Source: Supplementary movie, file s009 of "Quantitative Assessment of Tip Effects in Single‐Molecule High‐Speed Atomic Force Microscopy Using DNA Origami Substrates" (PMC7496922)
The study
The authors use a cell-free assay to test whether the scanning tip of a high-speed atomic force microscope affects protein-ligand binding. Triangular DNA origami on mica carry biotin: one single biotin in the centre of each of the three sides (trapezoids) and one biotin pair in a corner of each. They are incubated for at least 1 h with excess streptavidin, which stays in solution, then scanned continuously.

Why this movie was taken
It is one of a series at different line rates and set point ratios. The frame interval suggests about 30 Hz; the set point ratio is not labelled (0.7, 0.8 or 0.9). Single panel, no fluorescence: colour shows height, brighter being higher. Streptavidin appears as bright spots on the triangles. Field 1 × 1 µm, free amplitude 3.3 nm, about 18 s per frame, printed clock 17 to 637 s, scale bar 200 nm.

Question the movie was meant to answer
Does streptavidin occupancy of the single and paired biotin sites change or stay the same during continuous scanning?

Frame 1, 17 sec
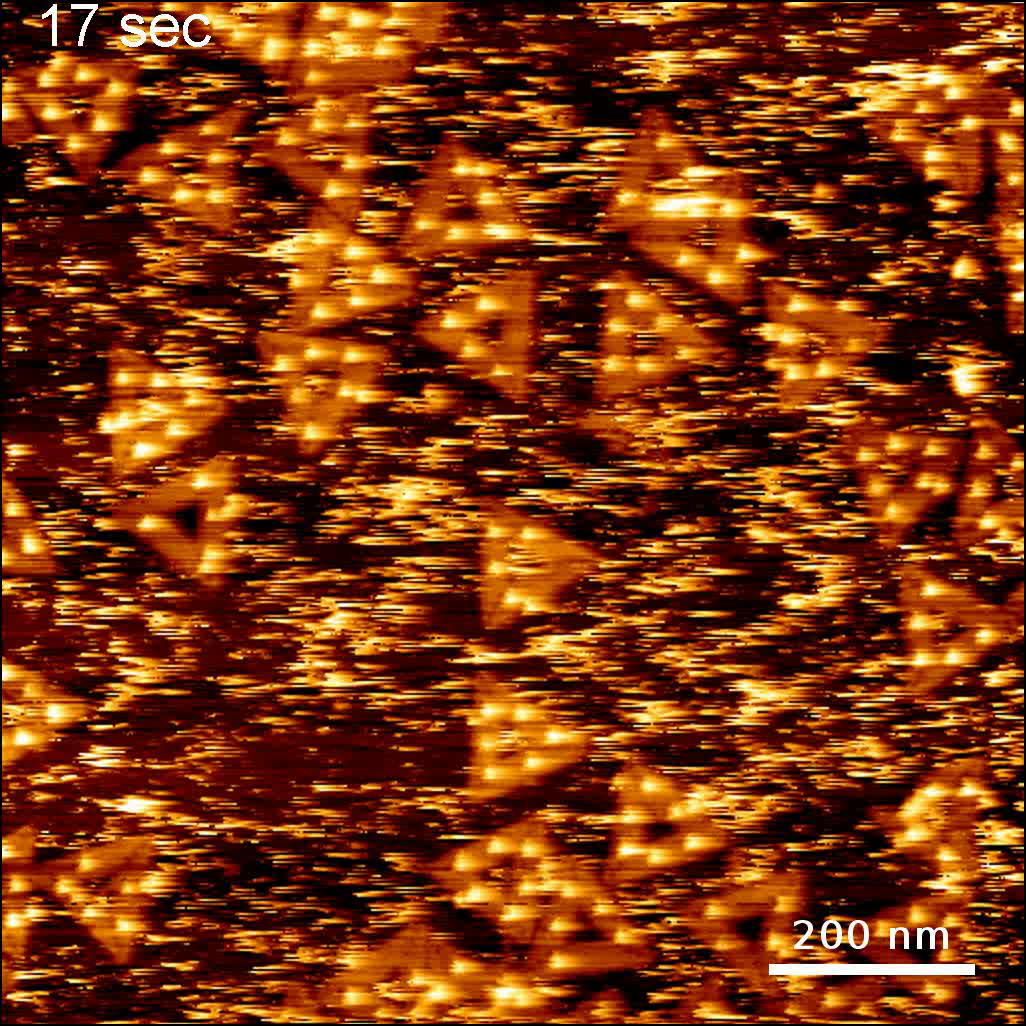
The system is a nanoscale binding board: each DNA origami triangle, held on mica probably through divalent cations bridging two negative surfaces, can present up to six streptavidin landing sites, three single biotins and three biotin pairs. Streptavidin is a tetramer with four biotin pockets, so a single biotin holds it through one pocket, while a pair can engage two and let one tether rebind if the other lets go. In other work this bond is among the strongest noncovalent ones known, with spontaneous release typically taking hours or longer. Losses within ten minutes would therefore point to the tapping tip, although free streptavidin could refill vacated sites.

At 17 s most sites appear loaded, as expected after incubation with excess protein: many triangles carry four to six discrete bright spots along their sides and near their corners. Occupancy is incomplete, though; one triangle in the close-up has a largely bare side. Such gaps could be missing biotin strands, sites that never bound, or early tip losses. Between triangles, short streaks one or a few scan lines long probably come from streptavidin weakly adsorbed on mica, moving or being pushed between line passes, whereas biotin-bound molecules stay put long enough to be resolved.

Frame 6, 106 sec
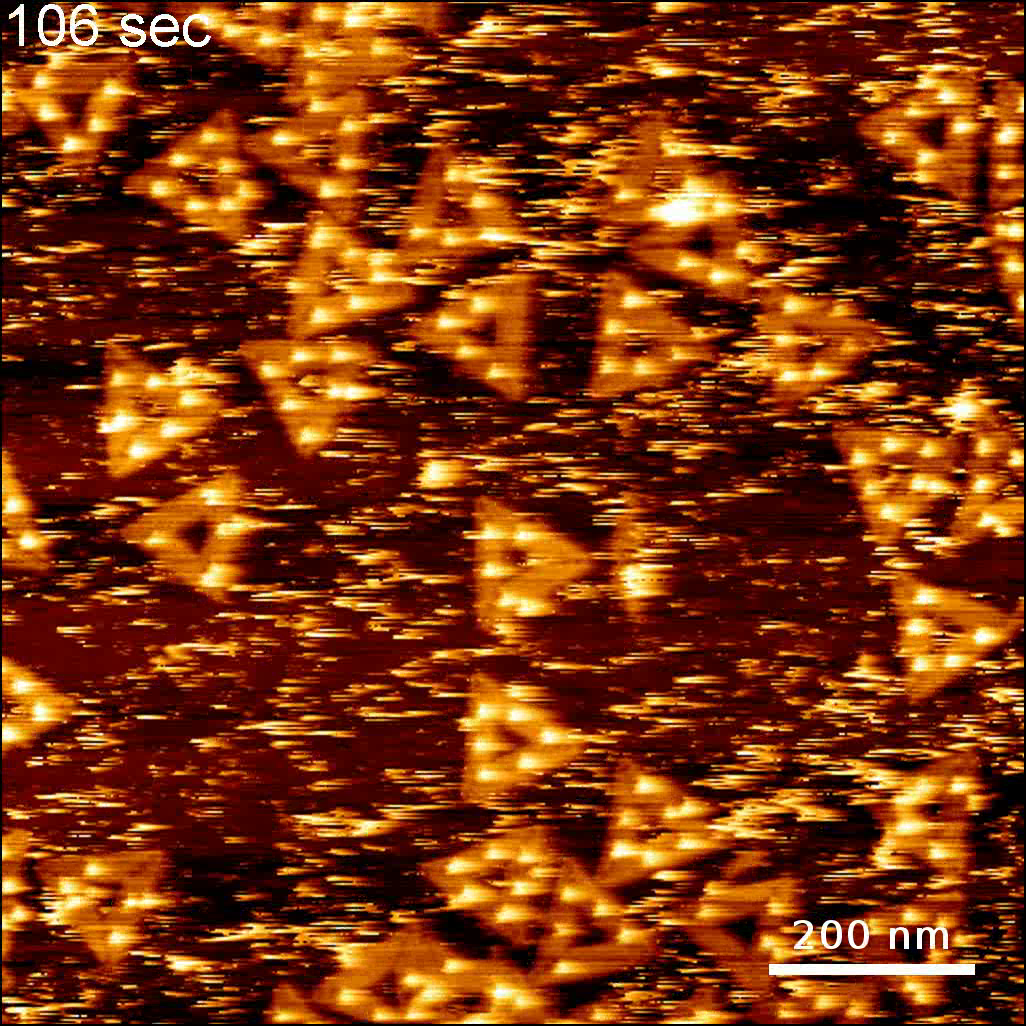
The streptavidin held by biotin mostly stays put, but one single site already lets go. In the triangle beneath the tall patch, a spot in the middle of the upper side is present at 17 and 35 s, gone at 53 s and still absent at 106 s, while its three corner spots, where the biotin pairs sit, remain. A single tether has no partner to hold the protein when it opens, so this is the loss expected first if the tip pulls on bound streptavidin. Most other triangles that can be followed keep their patterns, and the sparsely loaded one keeps its bare side, which favours missing or inaccessible biotins, though 90 s is short for judging refilling. On the central triangle, a fuzzy spot on the lower rim, off the regular six-site pattern, drops out at 70 s and returns by the next pass, as loosely held protein would.

Streaks thin on the mica beside the central triangle, from about a fifth of the area to under a tenth, but hardly to its left, so the weakly adsorbed pool shifts locally rather than being cleared. Some triangles near the edge of the field shift or turn slightly, carrying their streptavidin. A tall patch between two touching triangles becomes compact, possibly clustered protein. A fragment newly resolved beside the central triangle may be mobile origami or an aggregate.

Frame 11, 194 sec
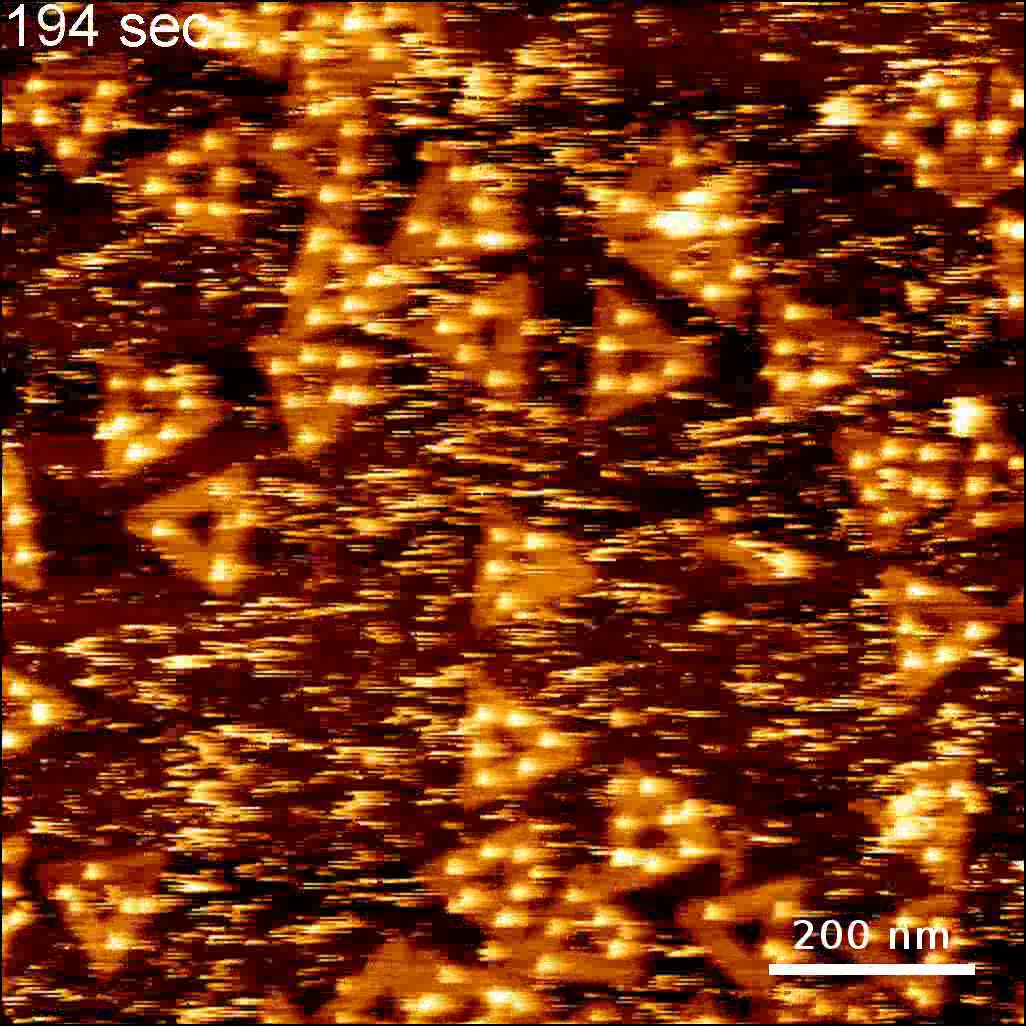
The biotin-bound streptavidin holds through this interval while the weakly attached pool keeps exchanging or moving. In the two neighbouring triangles below the tall patch, the main spots recur at the same sites through about five tapped passes, and the single site emptied by 53 s on one of them is still empty, so free streptavidin has not refilled it in more than two minutes. No further regular site shows a persistent loss or gain here. Two spots on outer rims, off the regular pattern, behave differently: at 194 s the one on the central triangle's lower rim is reduced to a faint smear, and the one on the triangle to the right of the patch group is missing. Both probably mark loosely held protein. The central cavity also looks less distinct at 194 s, which could be transient protein or poorer tracking by the tip.

On mica, streaks beside the central triangle recover during these passes, so the thinning I described earlier was not a lasting depletion; streptavidin probably re-adsorbs there or moves in. The fragment beside the central triangle changed shape, became indistinct, and a similar object now lies farther away, fitting a loosely held body, though its identity is uncertain. The tall patch persists, and another deposit beside the paired triangles is now compact and tall, probably aggregated protein.

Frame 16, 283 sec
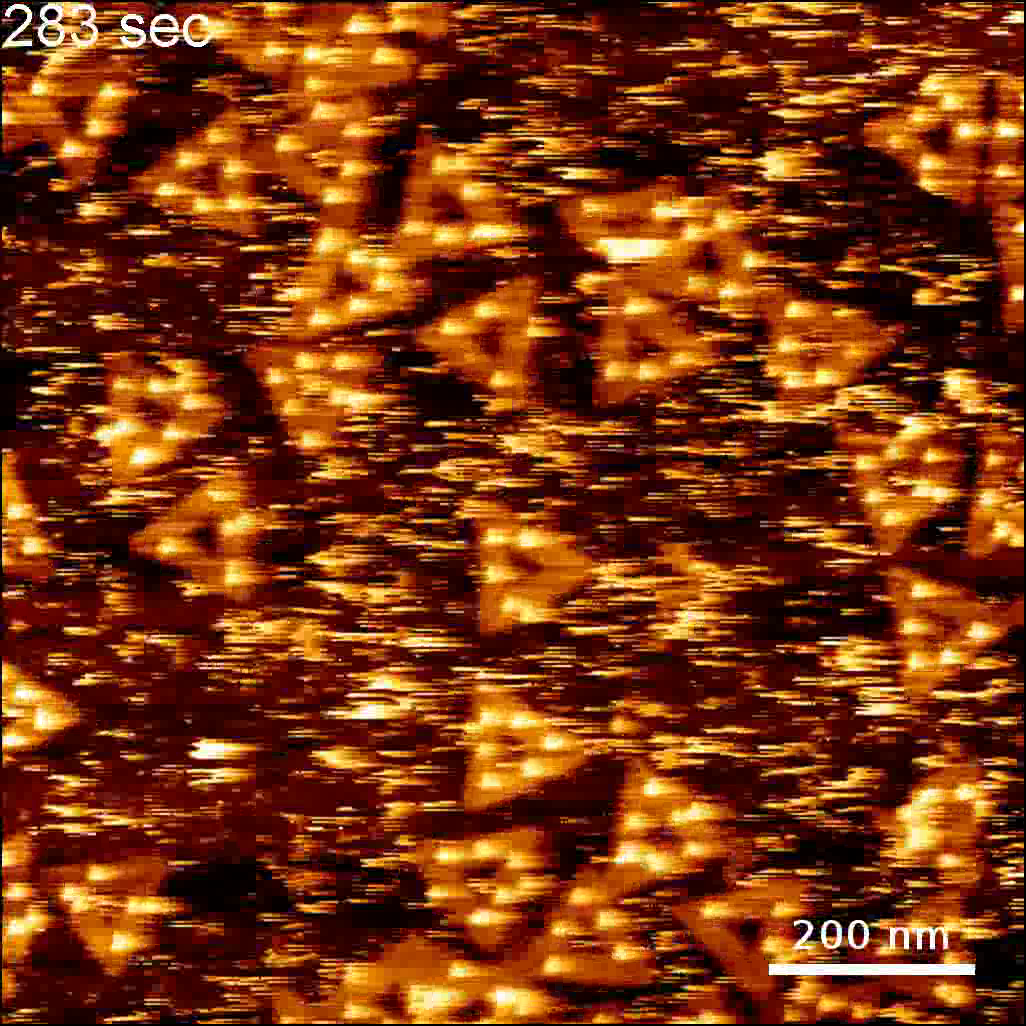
Single-tethered streptavidin now leaves while pair-bound streptavidin stays. In the sparse upper-left neighbour of the central triangle, the spot in the middle of the lower side, present on every pass to 230 s, is down to bare-DNA height by 247 s and stays empty through 283 s. In the same 18 s interval, the triangle beneath the tall patch loses the spot in the middle of its left side. The triangles stay put and their remaining spots keep their places, so neither loss can be a turn or a blur. Both positions fit single-biotin sites, whereas corner spots, the paired sites, persist. The bond normally lasts far longer than minutes, so the tapping tip is the likely cause, although nothing here shows an unscanned area for comparison.

The DNA–mica contact also yields. The two triangles joined at the tall patch shift and turn: by 283 s the upper one has a side where its apex was, and the lower one lies farther to one side with its cavity visible. The tall patch changes from compact to bar-like yet stays at their junction, so it may be protein bridging them.

On the central triangle, the loose rim spot blinks out at 265 s and is back at 283 s, and the cavity is distinct again. The mica pool remains dense and changeable, and the deposit beside the paired triangles has shrunk and spread.

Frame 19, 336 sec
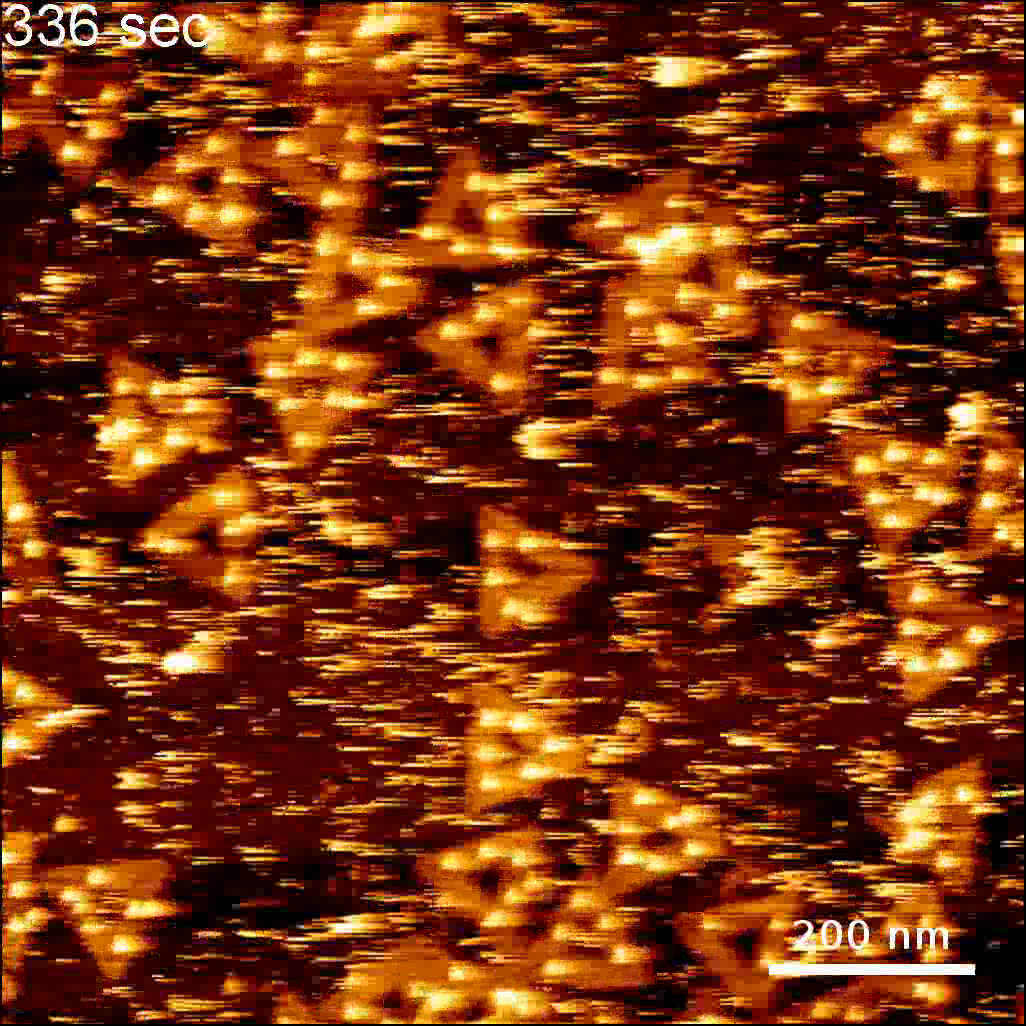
Streptavidin now binds a vacated site, so losses are reversible. On the triangle beneath the tall patch, a spot reappears in the middle of the upper side at 300 s and stays through 336 s, at the single site that emptied about four minutes earlier. The other single site on that triangle, emptied by 247 s, remains vacant and the corner spots hold. The neighbouring origami now crowds against this side, but its own spots are separate, so fresh binding from solution is the likelier reading. A biotin that refills was evidently still present and accessible, and the wait of minutes shows that refilling is slow despite excess protein.

The upper-left neighbour keeps its three remaining spots, with its lower side still vacant, and the central triangle keeps its spots and its bare flank. The triangle to the right loses its loose rim spot by 318 s.

The origami keep rearranging. The upper triangle at the tall patch has an apex where it had a side, a change that appears within about one 18 s pass and persists into the next; threefold symmetry hides the direction of rotation. The patch becomes oblique and two-lobed but stays at the junction, which fits protein pinning a pivot, though that is a guess. On mica, a compact deposit newly appears above the central triangle, and the irregular body beside it lies farther away, as expected for loosely held material.

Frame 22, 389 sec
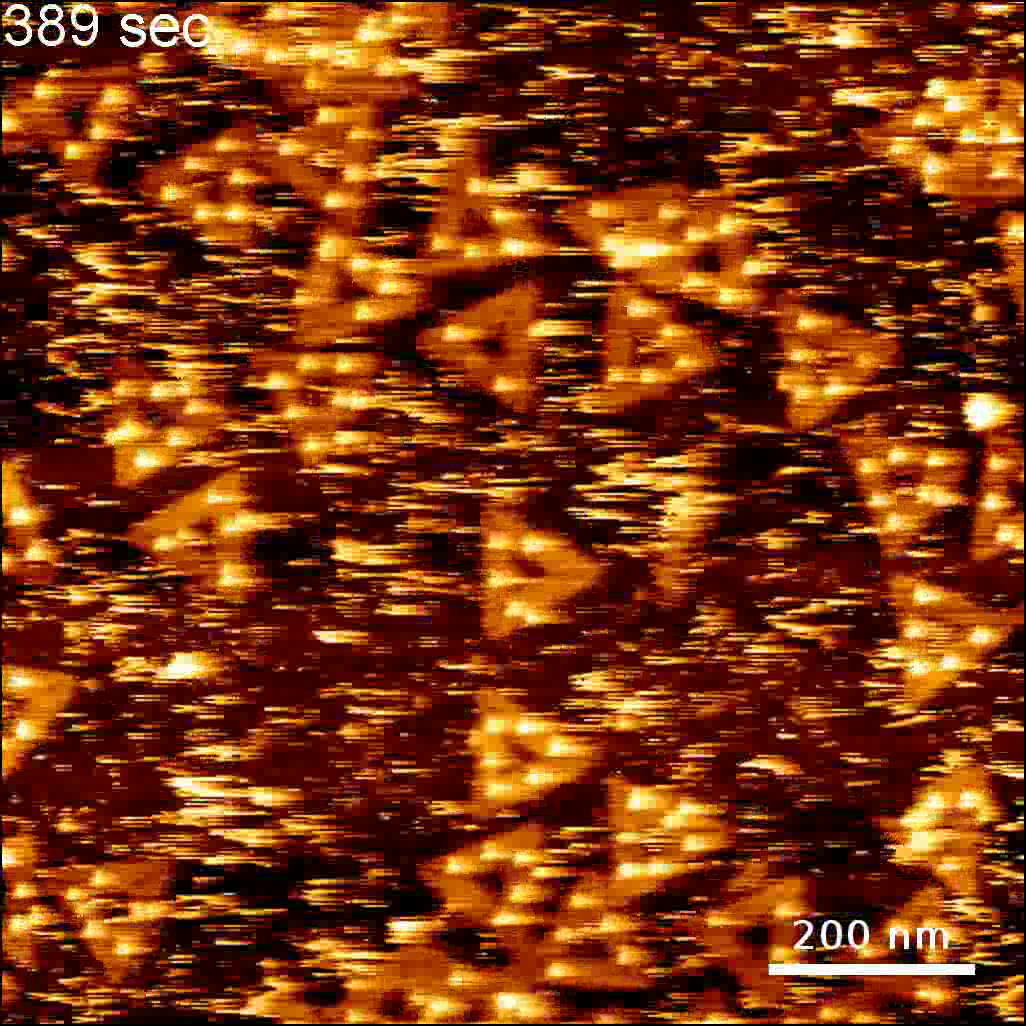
The sparse upper-left neighbour loses a second single-tethered streptavidin. The spot in the middle of its upper side, present on every pass through 354 s, is at bare-DNA height at 371 s and still gone at 389 s. That triangle has stayed in place and its outline is sharp, so this is a real vacancy rather than a turn or smear. It is left with two spots, both at corners where paired biotins sit, while its two occupied single sites have emptied in turn. This is the pattern expected if the tip can break one tether at a time: a pair can keep hold by one pocket while the other rebinds.

The crowded origami meanwhile come apart. The upper triangle at the tall patch turns over several passes until a side replaces its apex, while its lower partner shifts. By 389 s a dark gap of mica separates this pair from the triangle below. The refilled spot on that triangle's upper side remains after the neighbour pulls away, supporting true binding there rather than overlap from crowding. The patch keeps the pair joined, still consistent with bridging protein. The central triangle keeps its spots and its bare flank.

On mica, the compact deposit above the central triangle is gone within one pass. The irregular body nearby looks briefly like an arrowhead beside that triangle, then becomes elongated, so it may be a loosely held origami piece.

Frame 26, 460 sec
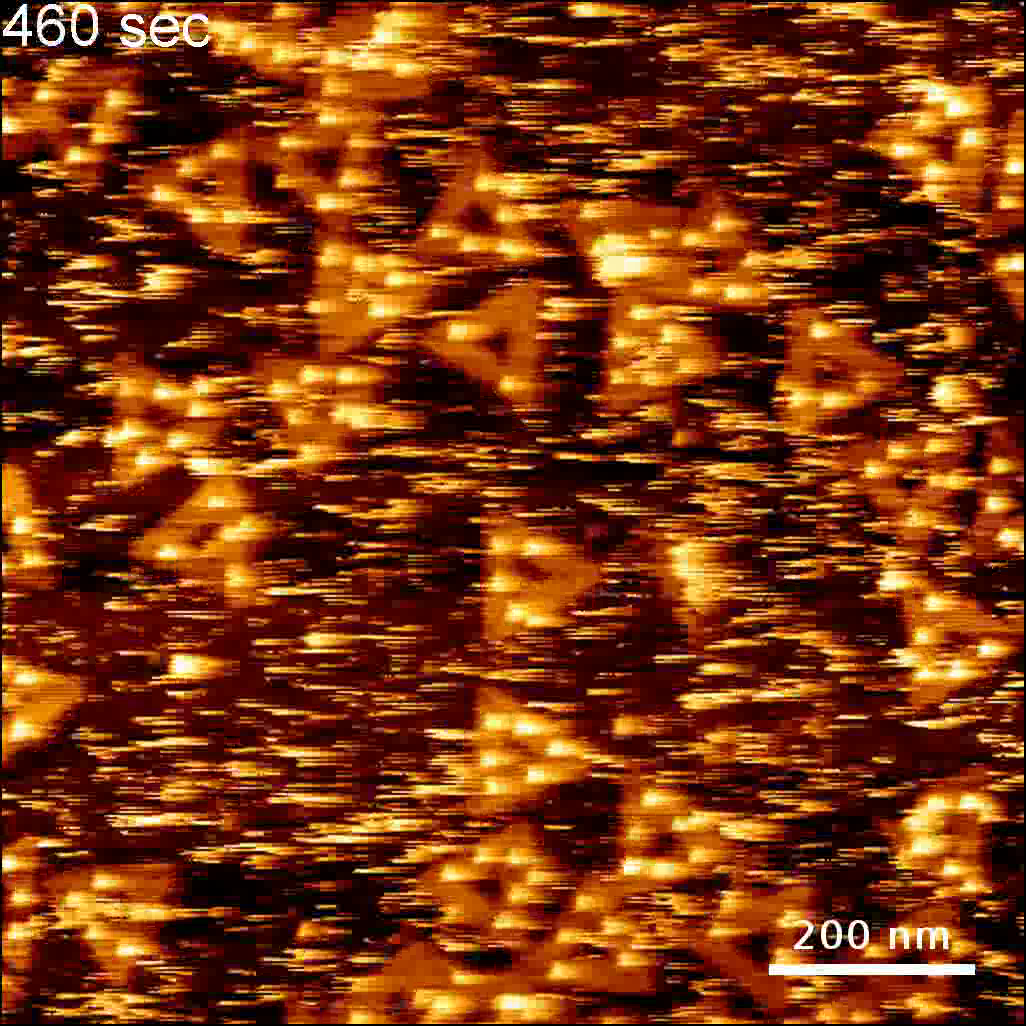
Single sites exchange in both directions while the paired sites hold. On the triangle beneath the tall patch, the left-side site that emptied by 247 s carries streptavidin again at 424 s and keeps it through 460 s, so all six positions are filled. A 120° turn could move a vacancy but not raise the count from five to six, so fresh binding is the better reading. Protein also seems to crowd its cavity at 460 s. In the triangle to the right of this group, the opposite happens: the spot in the middle of its left side is present at 442 s and gone at 460 s, with the cavity now open beside it and the corner spots intact.

The upper-left neighbour keeps only its two corner spots. The sites it lost earlier stay empty, although refilling elsewhere took minutes, so this wait is not yet decisive.

The origami keep swivelling on loosened mica contacts. The right-hand triangle tilts by roughly 15° around 424 s, carrying its protein. The upper triangle at the tall patch shows an apex at 424 s, then a side again by 442 s, so it apparently rocks, although threefold symmetry could hide a larger rotation. The patch stays at the junction. The gap opened beneath the pair closes by 442 s, so that separation was temporary. Near the right edge, another triangle becomes poorly defined while several spots remain, so its occupancy cannot be scored reliably.

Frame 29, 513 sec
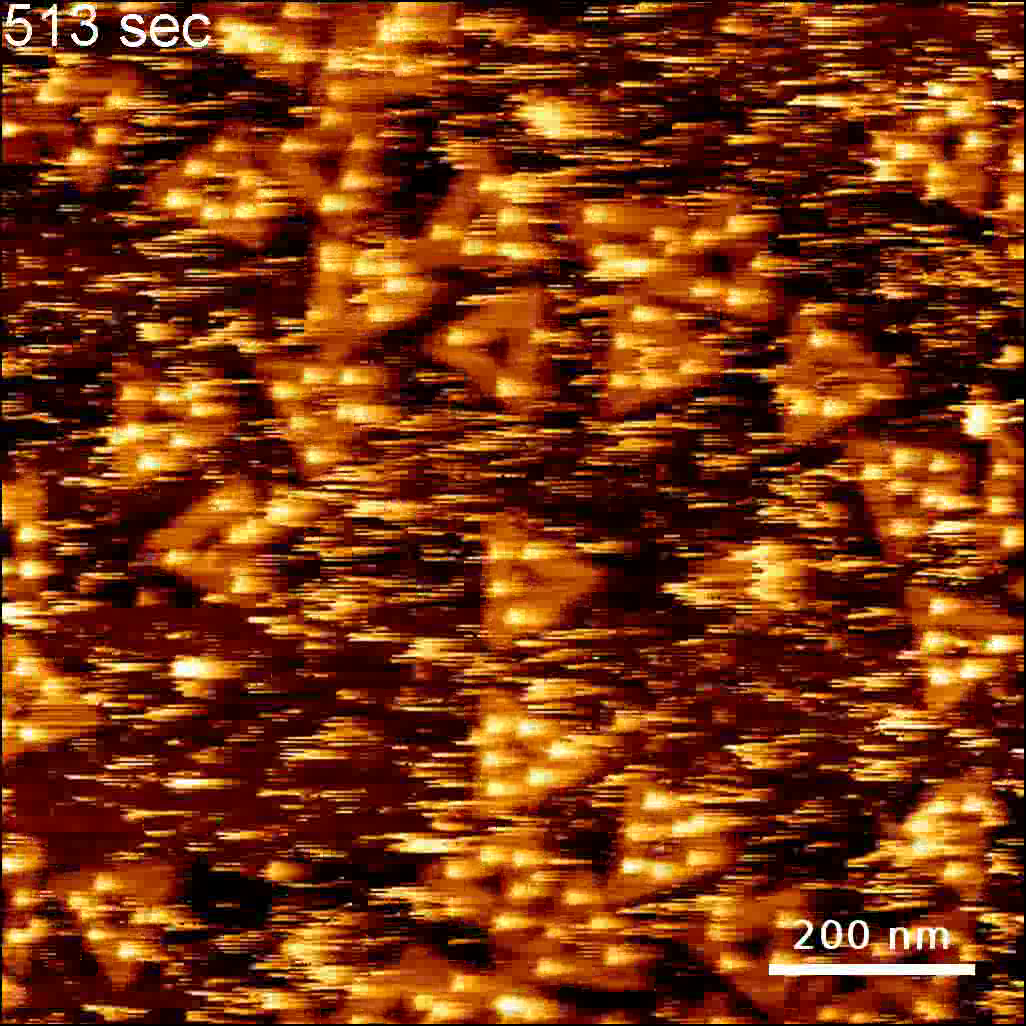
Pair-bound streptavidin again outlasts the single-tethered kind. On the triangle beneath the tall patch, the spot in the middle of the upper side fades at 477 s and is gone by 495 s, the second time this single site has emptied. The left-side site filled at 424 s keeps its streptavidin, so that gain was stable binding, whereas the material blurring the cavity comes and goes and is probably trapped protein. In the triangle to the right, the left-side site stays vacant. The central triangle keeps its four regular spots, but the loose spot on its lower rim is missing on all three passes. The triangle directly below it keeps all six. The bare side of the central triangle stays empty after more than eight minutes, favouring missing or inaccessible biotin there.

The tall patch flattens by 513 s while its right-hand triangle shows an open cavity ringed by several spots. The excess height was thus probably loosely piled protein, though some may still bridge the pair.

A triangle left of the central one is smeared at 477–495 s and sharp again at 513 s, with its spots in the same places, so loose protein rather than a turn probably blurred it. The irregular body beside the central triangle breaks into streaks and reappears farther away. A triangle near the right edge, indistinct at 460 s, is resolved again with several spots, so its blurring need not mean streptavidin loss.

